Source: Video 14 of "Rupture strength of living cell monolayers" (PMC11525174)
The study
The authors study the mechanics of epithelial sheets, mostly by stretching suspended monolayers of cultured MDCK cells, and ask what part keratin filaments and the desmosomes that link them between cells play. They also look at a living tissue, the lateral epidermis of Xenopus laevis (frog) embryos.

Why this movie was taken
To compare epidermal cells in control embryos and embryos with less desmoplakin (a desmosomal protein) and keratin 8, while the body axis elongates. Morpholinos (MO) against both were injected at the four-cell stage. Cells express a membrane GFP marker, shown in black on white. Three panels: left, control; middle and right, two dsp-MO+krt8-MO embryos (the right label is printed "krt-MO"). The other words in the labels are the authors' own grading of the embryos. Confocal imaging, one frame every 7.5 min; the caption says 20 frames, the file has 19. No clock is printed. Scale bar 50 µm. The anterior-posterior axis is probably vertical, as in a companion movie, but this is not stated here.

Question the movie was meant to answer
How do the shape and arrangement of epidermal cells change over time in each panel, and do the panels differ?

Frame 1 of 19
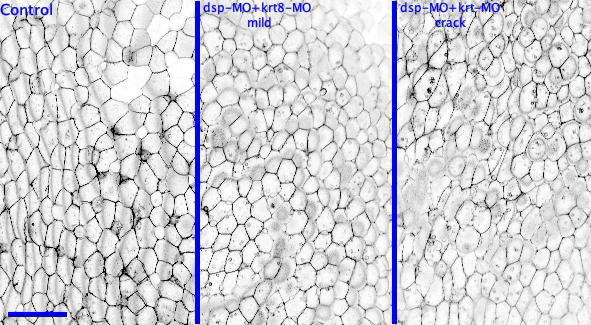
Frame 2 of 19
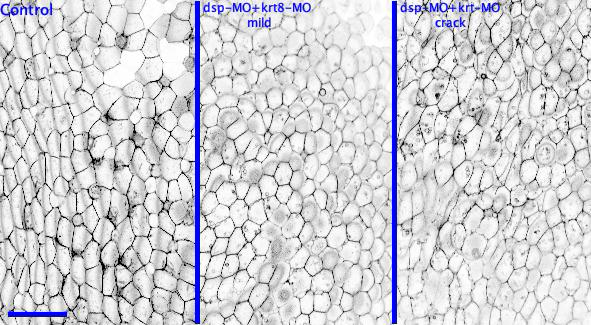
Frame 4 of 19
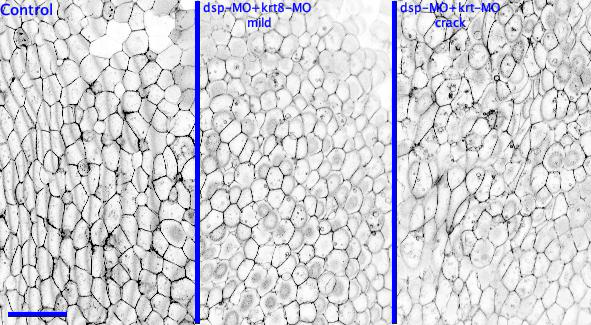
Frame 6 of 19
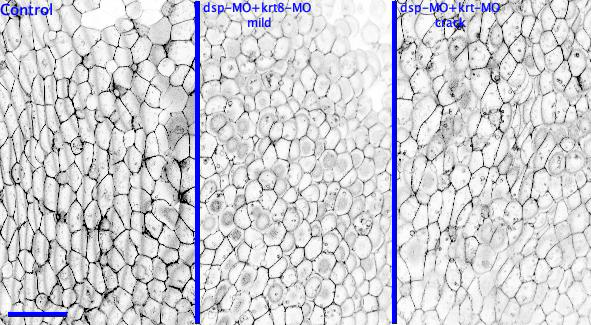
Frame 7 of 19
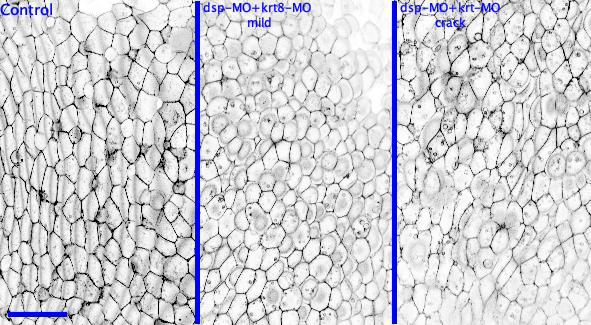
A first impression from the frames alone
Sheet extends and narrows while its cells stay compact. Frames and earlier notes: the sheet lengthens and narrows by about a fifth, yet cells look as rounded at the end as at the start. Control cells followed with their sheet become visibly longer and narrower. Inference: tissue strain has to be taken up by neighbour exchange, cell addition, division or shape relaxation. Losing the keratin-desmosome network might move skin from a solid-like stretch of cells to a more fluid response. Changing optical sections through domed cells, or a different region or stage, could produce the same mismatch.

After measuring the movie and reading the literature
Keratin-poor frog skin stretches; cell response uncertain
In one frog embryo with its keratin-desmosome network weakened, the skin sheet lengthened by about a quarter and narrowed by a fifth, but whether its cells stretched less than the sheet depends on how their outlines are measured, and normal skin also loses part of its cell stretch.

As a frog embryo lengthens, its flank skin is drawn out along the body. The authors report that control epidermal cells stretch about 40%, and cells short of desmoplakin and keratin 8 about 5%, and suggest that long-range tension no longer reaches them. They measured cells. The question here is whether the sheet itself still stretches.

In the one mild embryo shown, it does. Following texture forward and backward through 18 of 18 intervals, I find that the sheet lengthens by about 25% and narrows by 20% with no change in area. Four of four half-panels agree, so drift or the curved right edge cannot account for all of it. The control sheet lengthens by about 50% and narrows by 26%, and two of three regions of a second control embryo behave similarly.

Whether the cells stay compact is less certain, and the tests conflict. I compared late cells with early images stretched by the measured tissue strain, a change each test should see. Outlines and links between cell centres stay flat in the depleted sheet, where the stretched images double. But that segmentation also misses most of the control's elongation. A Fourier measure, which does see the control, gives 50 +/- 16% of the expected change in the depleted sheet and 69 +/- 10% in the control; these overlap. Across five windows the depleted value is 0.23-0.49 in four and 0.83 in one; with a narrower band it is 0.56-1.08 in all five, which speaks against a large gap. Matched cells show little axial change but the full shear change.

Control cells also part from their sheet, holding nearly all strain to about frame 10 and then shedding some. The contrast with the depleted sheet is suggestive, from one embryo each, with stage, region and strain rate unmatched.

The mechanism is untested. Neighbour exchanges and divisions were not counted. A followed cluster keeps a broadly similar layout by eye, so large-scale exchange is not evident. More regions are detected later, but in the control too. Domed cells with double outlines could hide elongated junctions beneath round caps. A switch from solid-like to fluid-like skin is not established.

What is left as new is narrow: the panel cited for low cell strain shows a sheet that extends about 25%. If the published 5% applies to this embryo, less tissue stretch alone cannot explain it. Three-dimensional junction outlines in staged siblings, with divisions and neighbour changes tracked, would decide it.

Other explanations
1. Domed cells and changing optical section make outlines look rounder while junctions below elongate (about 30%). For: double contours and round caps by eye; results depend on spatial band. Against: centre links are also flat, but share the segmentation. Untested: no z data.

2. Segmentation noise biases late frames to isotropy (about 40% as a major part; overlaps others). For: the same pipeline misses most control elongation. Against: wide-band Fourier, which does see control elongation, shows a mild shortfall in 4 of 5 windows.

3. Same relaxation in both embryos, slower strain in the mild one (about 30%). For: control also sheds strain in its second half; mild strain is slower; late Fourier values overlap. Against: early control retention near 1.

4. Cell addition or division at constant area. For: detected regions in the mild patch rise from about 133 to 160. Against: control rises too (69 to 94); double outlines may be counted twice. Divisions were not counted.

5. Tissue strain is an artefact of rotation or curvature (under 10%). Against: left and right halves agree, and there is lengthening as well as narrowing. No z data to exclude a part.

Percentages overlap because these can act together.

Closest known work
PMC11525174 (opened; nearest): same movie and condition, low cell strain; no tissue strain in what I read; explained by lost force transmission. PMC7850623 (opened): splits tissue shear into cell elongation, T1s and division in epithelial colonies; same kind of split, in vitro, no keratin or desmosome depletion in passages read. PMC13558057 (opened): keratin bundling in stretched domes over hours to days; no tissue-versus-cell split in passages read. PMC6381790 (abstract only): stretched Xenopus tissue, shape, stress and division. PMC5861998 (abstract only): morpholino side effects in Xenopus, a caution. In the searches made I found no report of tissue strain parting from cell strain after keratin/desmoplakin loss. Left as new: the tissue strain of one mild depleted sheet (x1.26, x0.80) set beside the published low cell strain.

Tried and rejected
Matched-cell shape changes: too few control matches (3-25 per interval); mild result mixed (axial flat, shear affine). Cell-sized affine registration: gave cell-scale shear below tissue in both panels (mild 0.10 of 0.22, control 0.07 of 0.33), but failed its synthetic control (axial -0.05 instead of +0.22), so discarded although it favoured the claim. Strictly filtered segmentation: flat in mild, but selects round cells and fails in control. Whole-panel Fourier shape in fixed windows: small mild change (Qy about 0.20 to 0.23, Qxy -0.14 to -0.18), replaced because control cells leave the field; severe panel fell 0.36 to 0.13 there, but with different cells entering. Three jobs stopped without output or with an error.

